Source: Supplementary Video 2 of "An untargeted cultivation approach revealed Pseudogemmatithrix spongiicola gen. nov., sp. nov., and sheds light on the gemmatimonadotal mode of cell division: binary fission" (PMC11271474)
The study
The authors isolated two closely related bacterial strains of the little-studied phylum Gemmatimonadota from a freshwater sponge, and use time-lapse microscopy and image analysis to study how the cells reproduce. Earlier descriptions of this phylum, based on still images, proposed more than one mode of division.

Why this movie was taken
To follow individual cells of one isolate, Strain 318T (rod-shaped, no genetic modification or drug treatment), in real time. Live cells lie on a 1% agarose cushion made with limnic M3 growth medium under a sealed cover slip. Single panel, phase contrast, 100x oil objective with an extra 2x lens; cells appear dark on a lighter background. There is no stain or fluorescent marker, so the blue tint is not a label. Images were taken every 40 min; the printed clock runs from 00:00 to 56:00, read as hours:minutes (85 frames). The movie was image-stabilised. Scale bar 2 µm.

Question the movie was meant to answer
How do individual cells change over time, do they divide, and if so, where along the cell?

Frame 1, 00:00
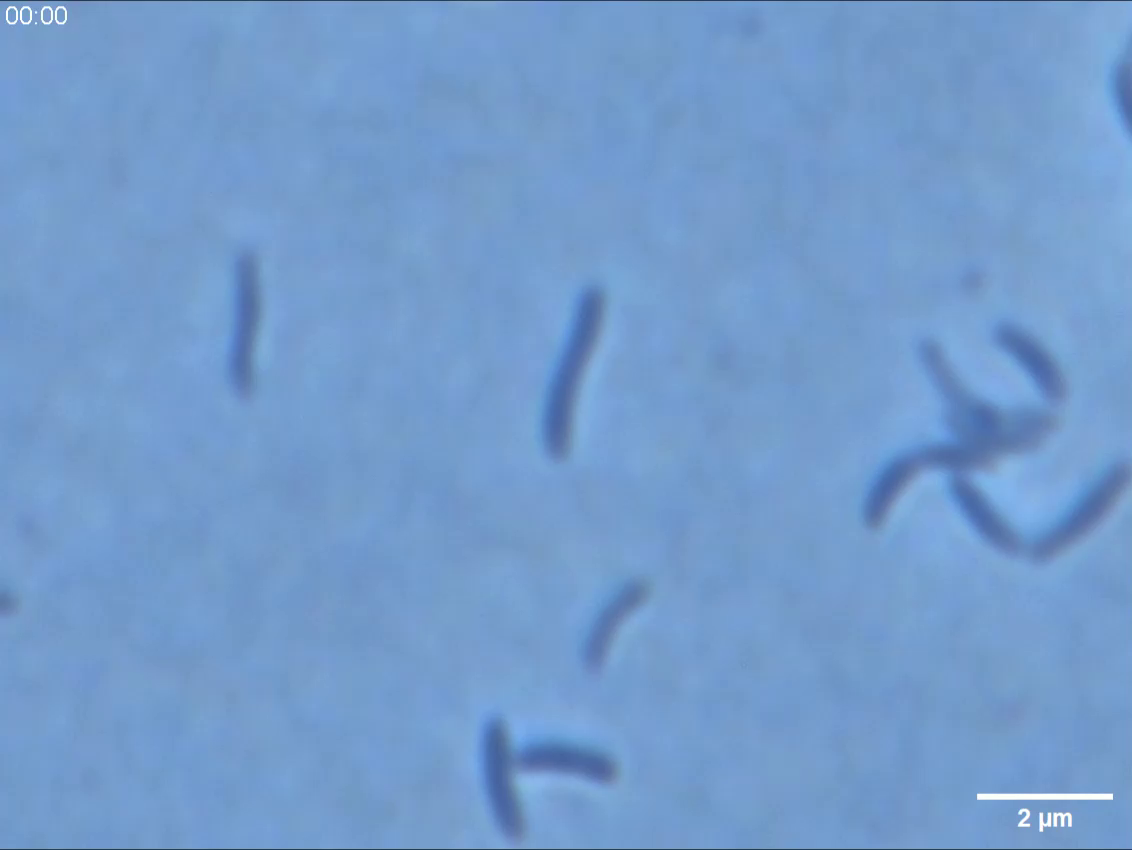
These Gemmatimonadota cells lie on nutrient agarose at the start of the recording, each a slender, gently curved rod whose contrast comes from its dense cytoplasm. Members of this phylum have a Gram-negative-type envelope, so to enlarge, a cell must insert new peptidoglycan and outer membrane while copying its chromosome. In most rod-shaped bacteria, an FtsZ ring then recruits the septum-building machinery, usually at midcell, and the cell splits into two similar daughters. Budding bacteria instead build a new, initially smaller cell from one site, often a pole; the relative Gemmatimonas groenlandica was described as dividing by binary fission with occasional budding [PMC7844134]. Still images cannot easily separate these modes, because a small cell attached to a larger one could be a bud, an unequal division product or merely a neighbour. Following one cell over time can show where it narrows and what each daughter inherits.

The isolated central rod is about 2.5 µm long and 0.4 µm wide, with no clear constriction or bud. Nearby separate cells span roughly 1.5 to 2.1 µm, probably reflecting different stages of the growth cycle. The T-shaped pair and the crowded group show cells touching or overlapping, but this frame cannot tell whether they are siblings. Growth rate, and whether these cells are still in lag, remain unknown.

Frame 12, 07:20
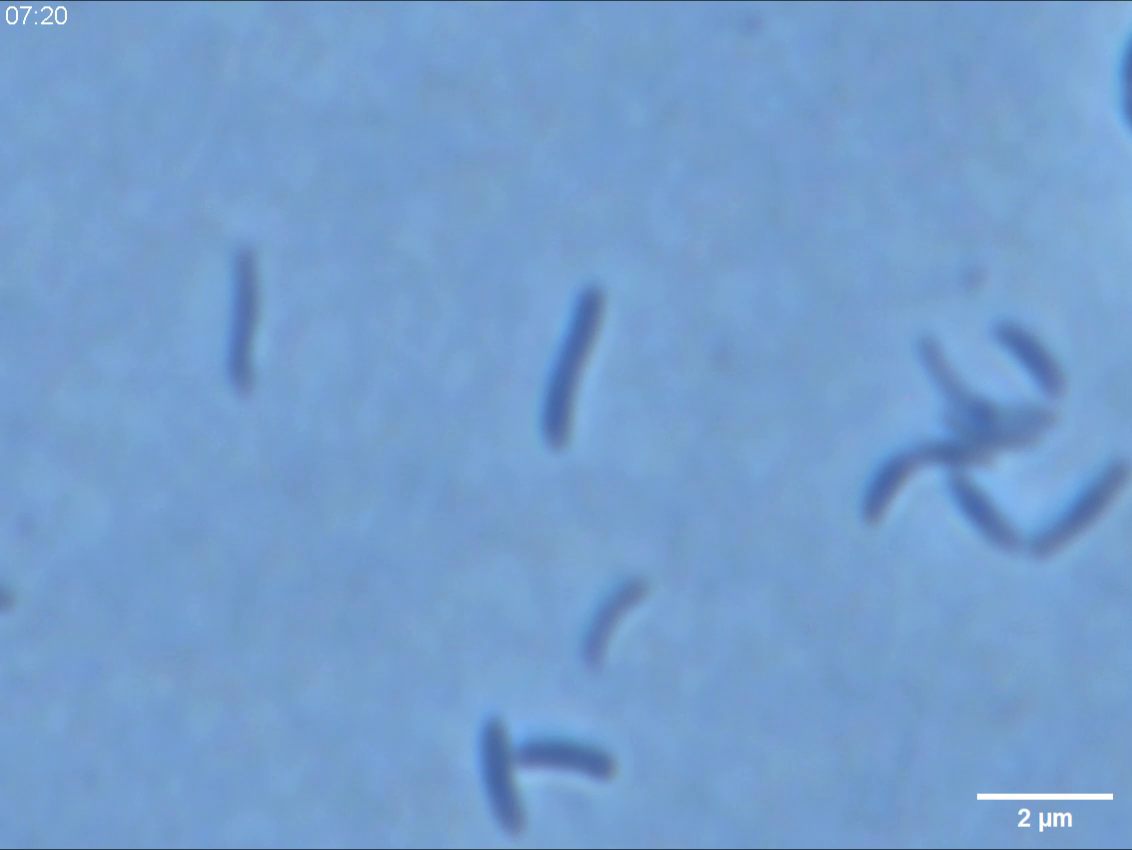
No cell shows measurable growth over these 7 h 20 min, so the population is probably in lag or growing too slowly to detect here. Two cells get slightly shorter instead: the central rod goes from about 2.5 to 2.35 µm, and the upright member of the T-shaped pair loses about 0.1 µm of its roughly 1.8 µm while its partner beside it keeps its length. Loss of water or cytoplasm after transfer could do this, although the change is close to the measurement limit and a slight tilt would look similar. The other isolated rods and the resolvable cells at the edge of the crowded group keep their curvature and nearly the same length. No cell constricts, and none forms a bud.

Cells moved to a fresh surface often first adjust transport, metabolism and ribosome production before net wall expansion resumes. That could be happening here, but phase contrast cannot show it, and dormant or dead cells could look the same. The cells also stay in place, so any later separation of siblings should be traceable. The touching cells have not clearly separated, leaving their kinship unresolved.

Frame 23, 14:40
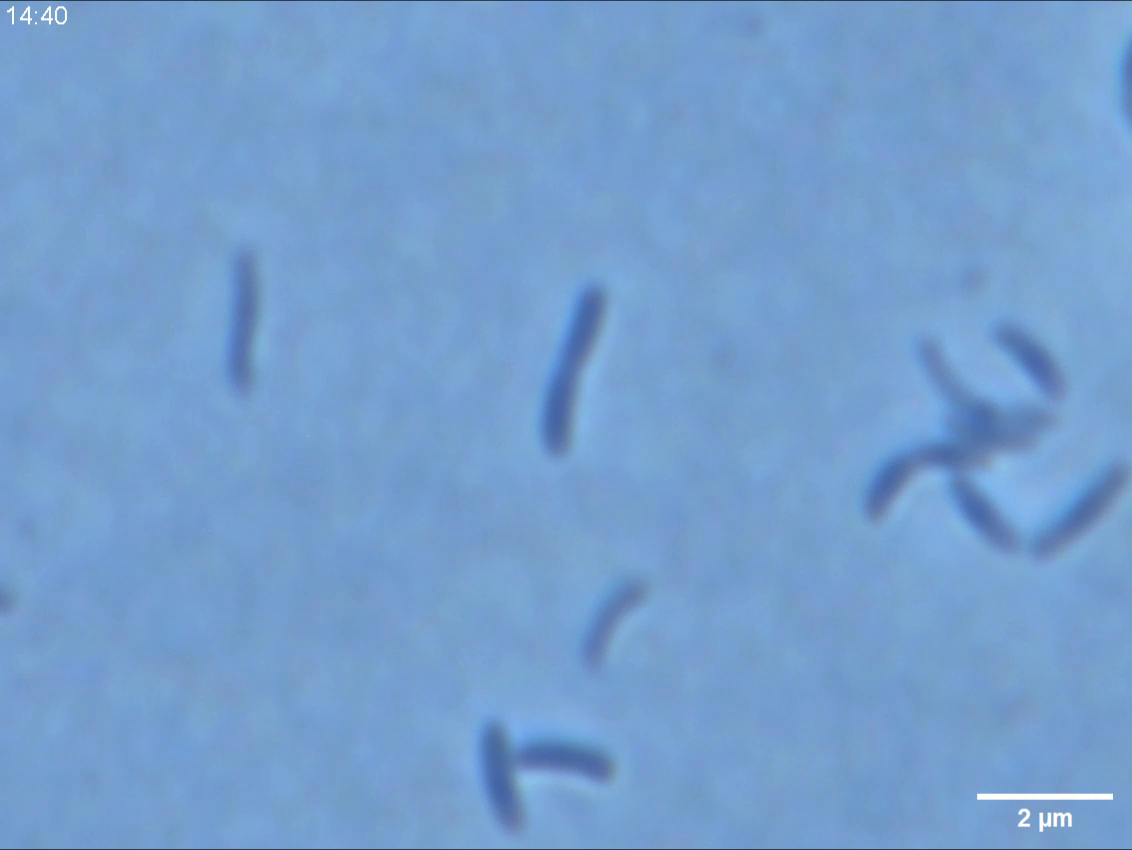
The central rod has probably begun to grow slowly, while its neighbours still show no net growth. From about 10:00 its lower end advances gradually and its upper end stays put, adding between 0.1 and 0.2 µm. That only restores its starting length, but the steady direction favours real extension over flicker. Because the rod could also be pushed along the agarose, one moving end does not prove polar growth.

By 14:40 the rod also looks faintly waisted and slightly bent near midcell, with two similar halves. This could be the start of envelope constriction by a septal machine, which in many bacteria is organised by FtsZ, though a bend alone could look similar. Deepening at the same place would support it. No bud is visible.

The upright cell of the T-shaped pair moves the opposite way: it has now lost about a tenth of its starting length while its partner stays the same, so it is probably shrinking, perhaps by losing volume, although a tilting cell would also look shorter. The other isolated rods and the resolvable cells of the group change little, so they may be in a longer lag, dormant or dead.

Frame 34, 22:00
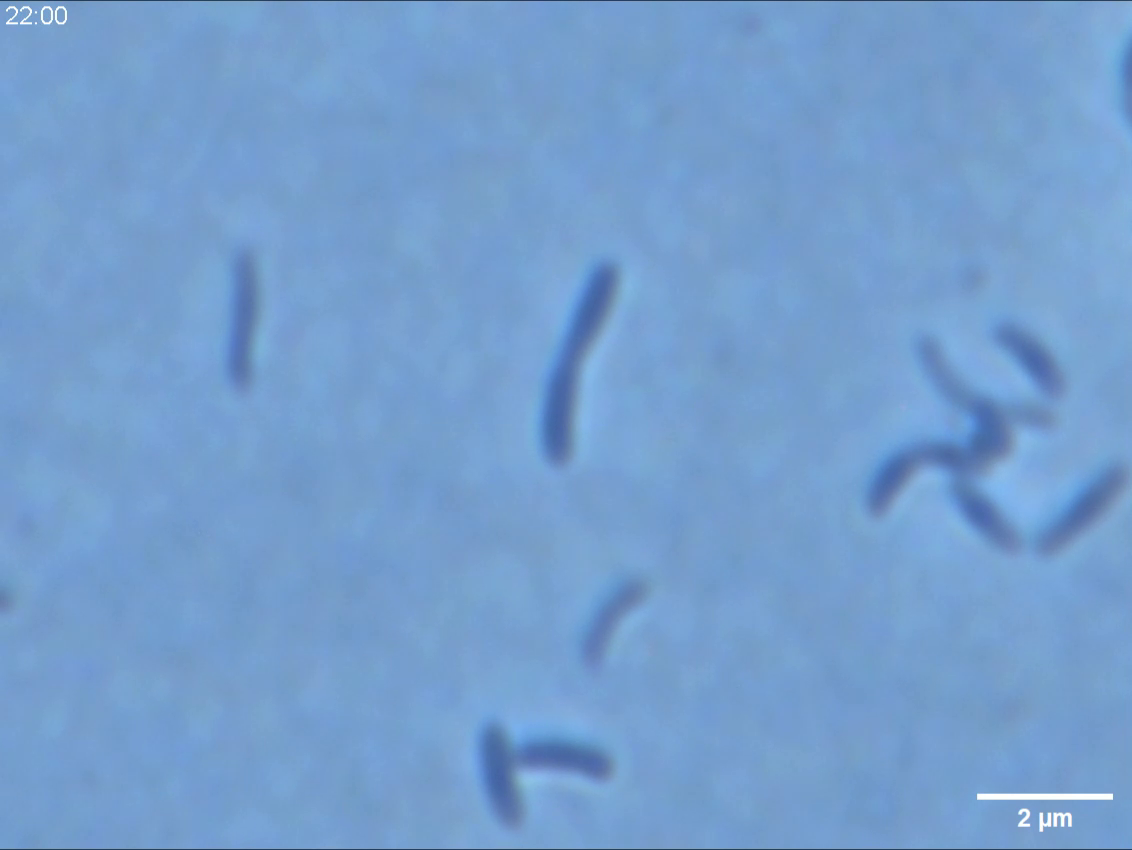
The central rod is now clearly growing, lengthening from about 2.6 to 3.1 µm at nearly constant width, so it is probably adding envelope along its length. At this average rate, doubling would take more than a day. Its lower end advances a little first. Its upper end then moves outward, mostly in the last few hours, so sliding of an unchanged rod cannot explain the gain. Insertion near midcell, along the sidewalls or at the poles could all move both ends this way, and nothing on the wall marks which it was.

The bend and faint waist persist near midcell, between halves of similar length, but have not deepened, so they may be no more than a curve in the rod. No bud is visible.

In the crowded group, a blurred cell snaps into a sharper, more compact form between 18:40 and 19:20. That is probably a loosely attached cell shifting or settling, not growth, although abrupt rounding of part of a cell cannot be excluded where several overlap. The upright cell of the T-shaped pair continues to shorten, down to about 1.5 µm, and the other resolvable cells do not lengthen. Cells sharing this medium therefore differ markedly in when, or whether, they resume growth, as starved Escherichia coli do when nutrients return [PMC11773413].

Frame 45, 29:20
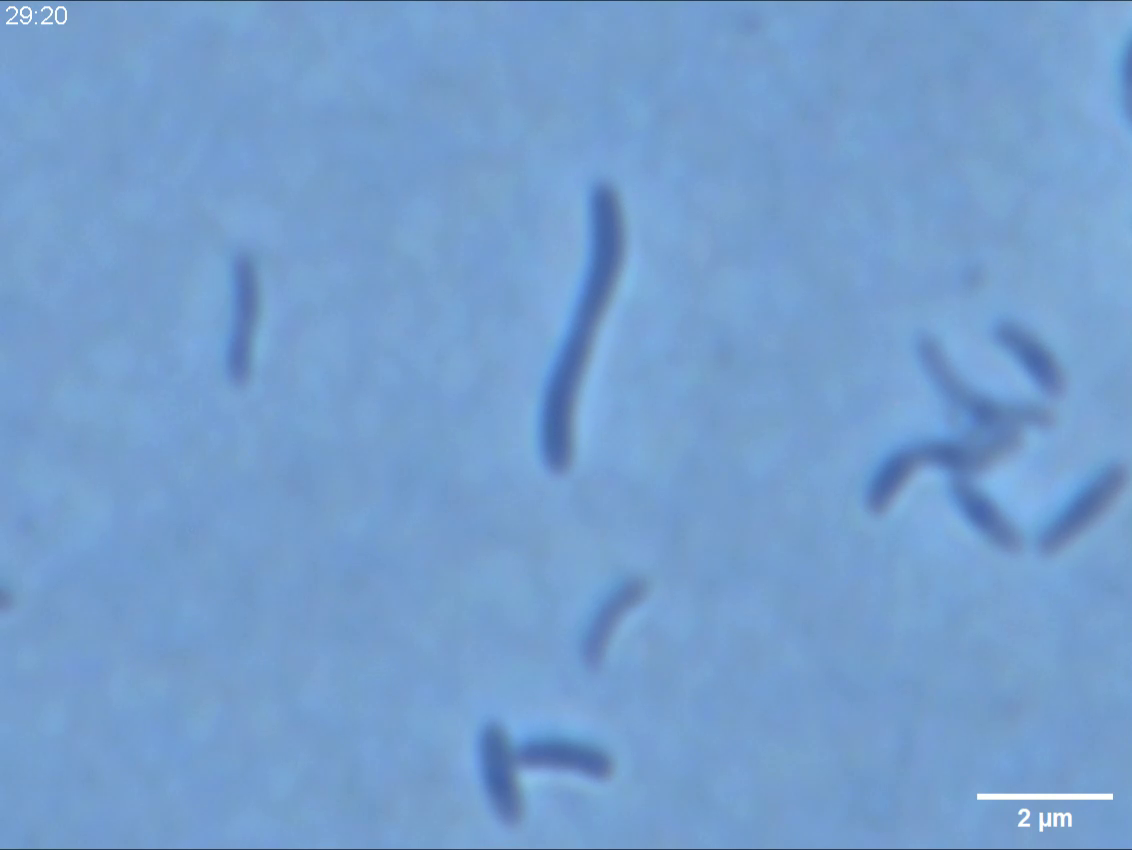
The central rod has moved into much faster growth, lengthening along its curve from about 3.1 to 4.4 µm, more than twice the gain of the previous interval, at nearly constant width. This pace implies doubling in roughly 13 to 15 h and probably reflects restored biosynthetic capacity driving envelope synthesis.

Its upper end advances steadily by about 1.2 µm, while the lower end moves only about 0.1 µm. Polar insertion could explain this, but so could insertion elsewhere if the lower half sticks to the agarose. From about 28:00 the upper part curves, making the cell S-shaped, perhaps through uneven wall growth or drag on the advancing end.

The middle remains slightly slimmer, but no sharp constriction has formed despite all this elongation, so the waist is not behaving like a closing septum. No bud is visible.

The other isolated rods and the T-shaped pair still do not grow. One cell in the crowded group blurs again, supporting loose attachment there.

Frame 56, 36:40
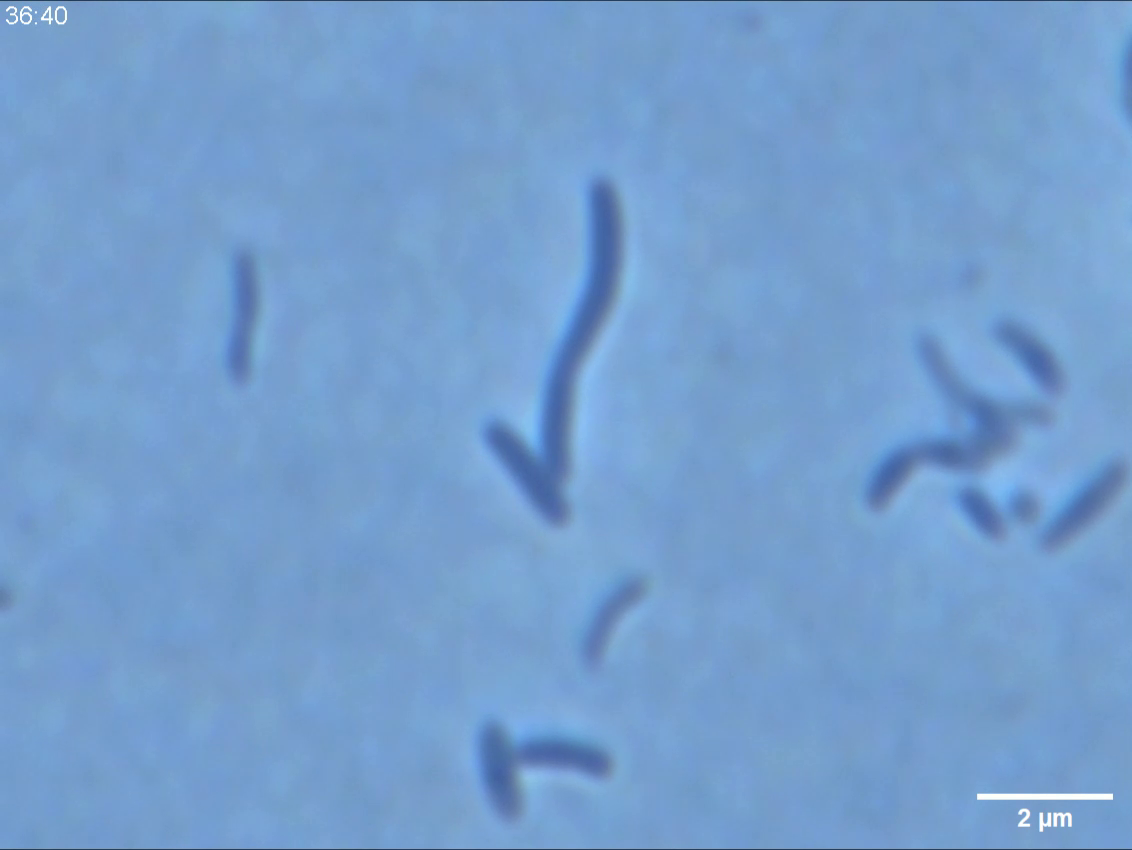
The central rod divides, and unequally: it reaches about 5 µm by 32:00 without a clear constriction, then by 33:20 shows a narrow junction about 1.5 µm from its lower pole. The daughters span roughly 27% and 73% of a combined length near 5.5 µm, so the septum did not form at the faint midcell waist. A division machine, perhaps organised by FtsZ, probably closed off-centre. The shorter daughter has nearly full width and keeps the existing lower end, favouring transverse division of the rod over outgrowth of a narrow bud.

The daughters are still end to end at 34:00, but by 34:40 their new ends have slipped past each other, and by 36:00 the siblings form a V, suggesting that they have separated. Growth of the longer daughter, from about 3.8 to 4.6 µm, probably helps drive this sliding; the shorter one gains less.

In the crowded group, a rod that had kept its shape suddenly becomes a shorter rod beside a small round body between 36:00 and 36:40, within one 40-min step. Fragmentation or the rounding up of part of the cell is likely, because in another recording of this strain non-growing rods collapse just as abruptly into round bodies, although those are larger. This is not a division like the one above, since no growth preceded it. Other isolated rods and the T-shaped pair do not grow.

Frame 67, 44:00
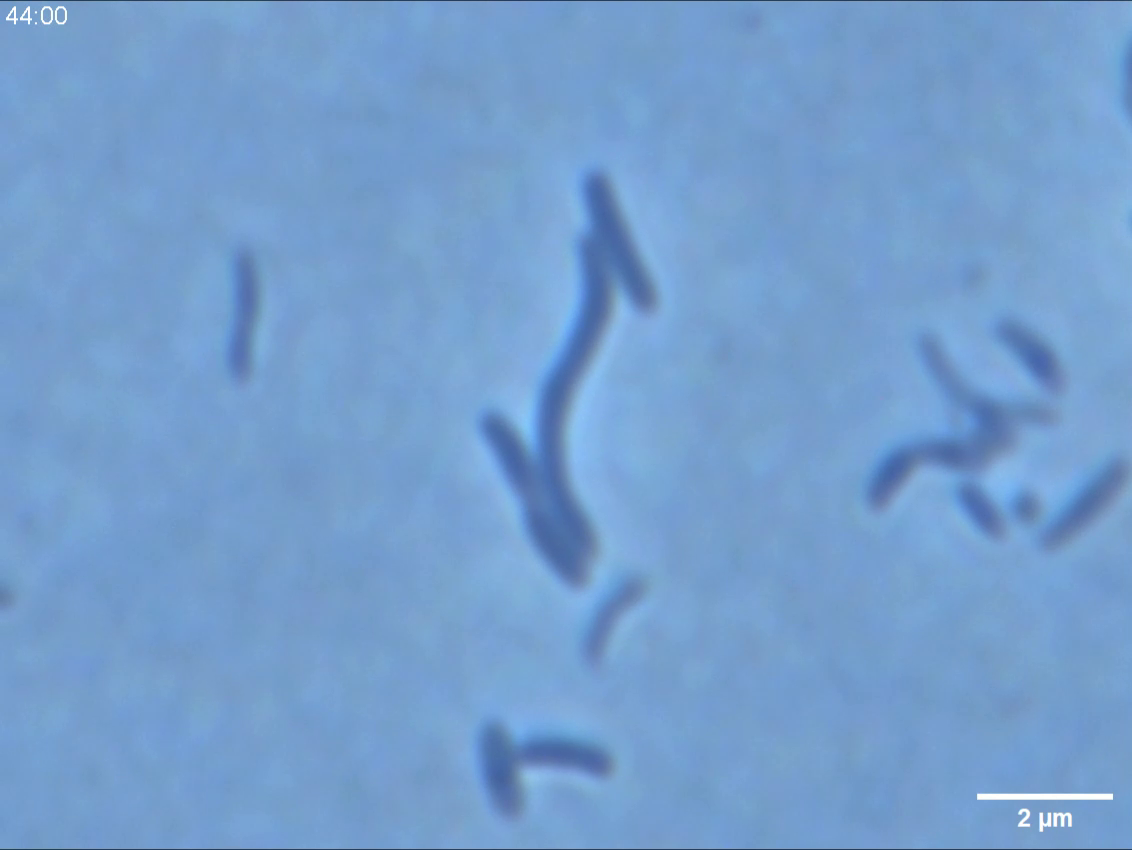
The longer daughter divides unequally again, this time near its other end. It elongates from about 4.6 to 5.5 µm by 40:00 without a clear constriction, then narrows sharply by 40:40 about 1.8 µm from its upper pole. By 41:20 it has released a nearly full-width rod of that length, roughly 30% of the combined length, which keeps the original upper pole. This repeats off-centre transverse division and offers no sign of budding. The remaining long cell now has two division-derived ends, so septation is not confined to one inherited pole. Perhaps chromosomes segregate in this elongated cell so that septa form beside its terminal compartments, but DNA and division proteins are invisible here.

The new siblings are already side-slipped when first seen apart, and all three cells keep growing. The middle cell reaches about 4.8 µm and the new rod about 2 µm. The first short daughter lengthens from about 1.7 to 2.7 µm; its late midcell notch could be septation or overlap with its sibling. The lineage's length would double in roughly 12–13 h. In the crowded group, the small round body stays beside its shortened rod, so that change was lasting, and no cell outside the lineage grows.

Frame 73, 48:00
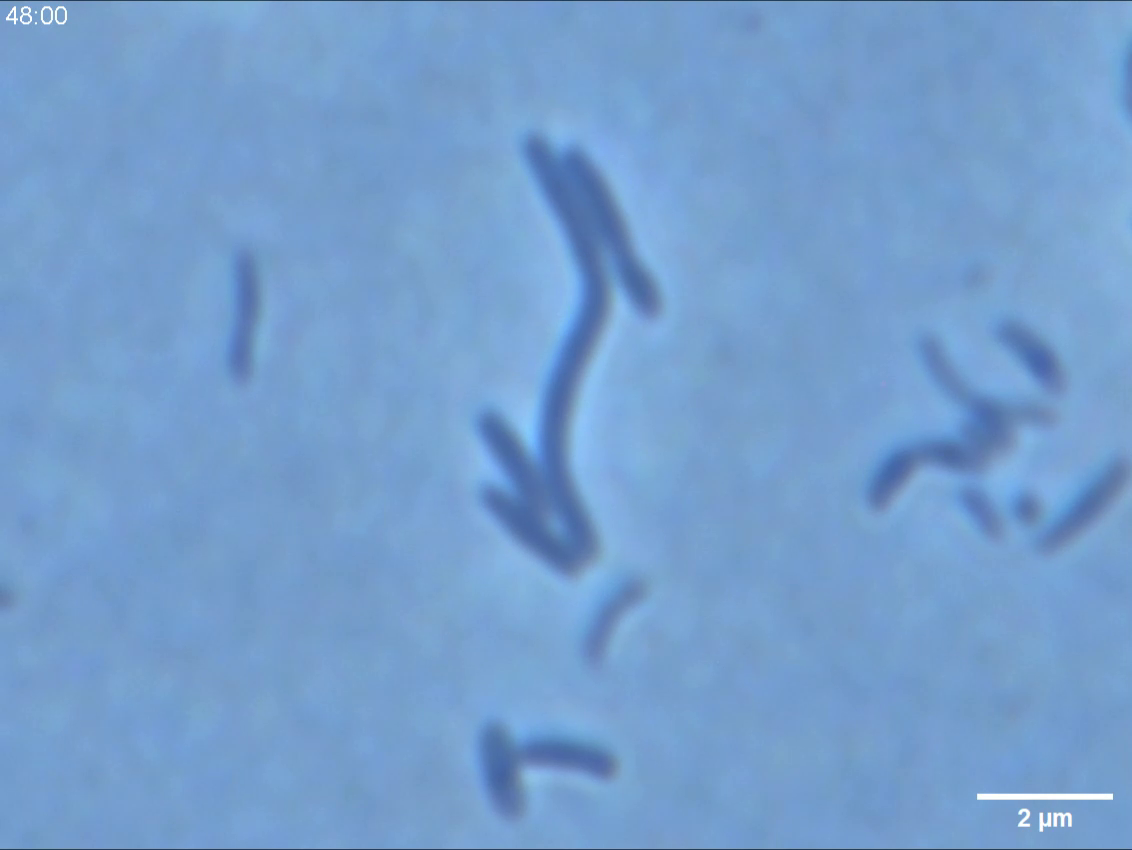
The first short daughter has divided, so its midcell notch at 44:00 was probably a septum rather than overlap with its sibling. The two pieces hinge apart at that notch by 44:40 and lie side by side by 45:20. They inherit roughly equal shares of a parent about 2.7 µm long, unlike the two earlier unequal divisions. Perhaps a septum forms at a limited distance from a pole, near midcell in a short rod but off-centre in a long one; one such division cannot establish that rule. No bud is visible.

The long cell grows fastest, from about 4.9 to 6.5 µm, already longer than at either earlier division yet without a clear constriction. Its upper end, made by the second division, slides past its sibling, while its lower end stays nearly fixed among its relatives. Growth at that pole or elsewhere behind a held lower end could explain this.

The upper rod reaches about 2.5 µm and shows a faint late kink, too slight to call septation. The cells outside this lineage still do not grow. In the crowded group, the shortened rod beside the round body abruptly pales between 44:00 and 44:40 while the round body and the neighbouring rod do not, perhaps because it has lost cytoplasm, although tilting could look similar.

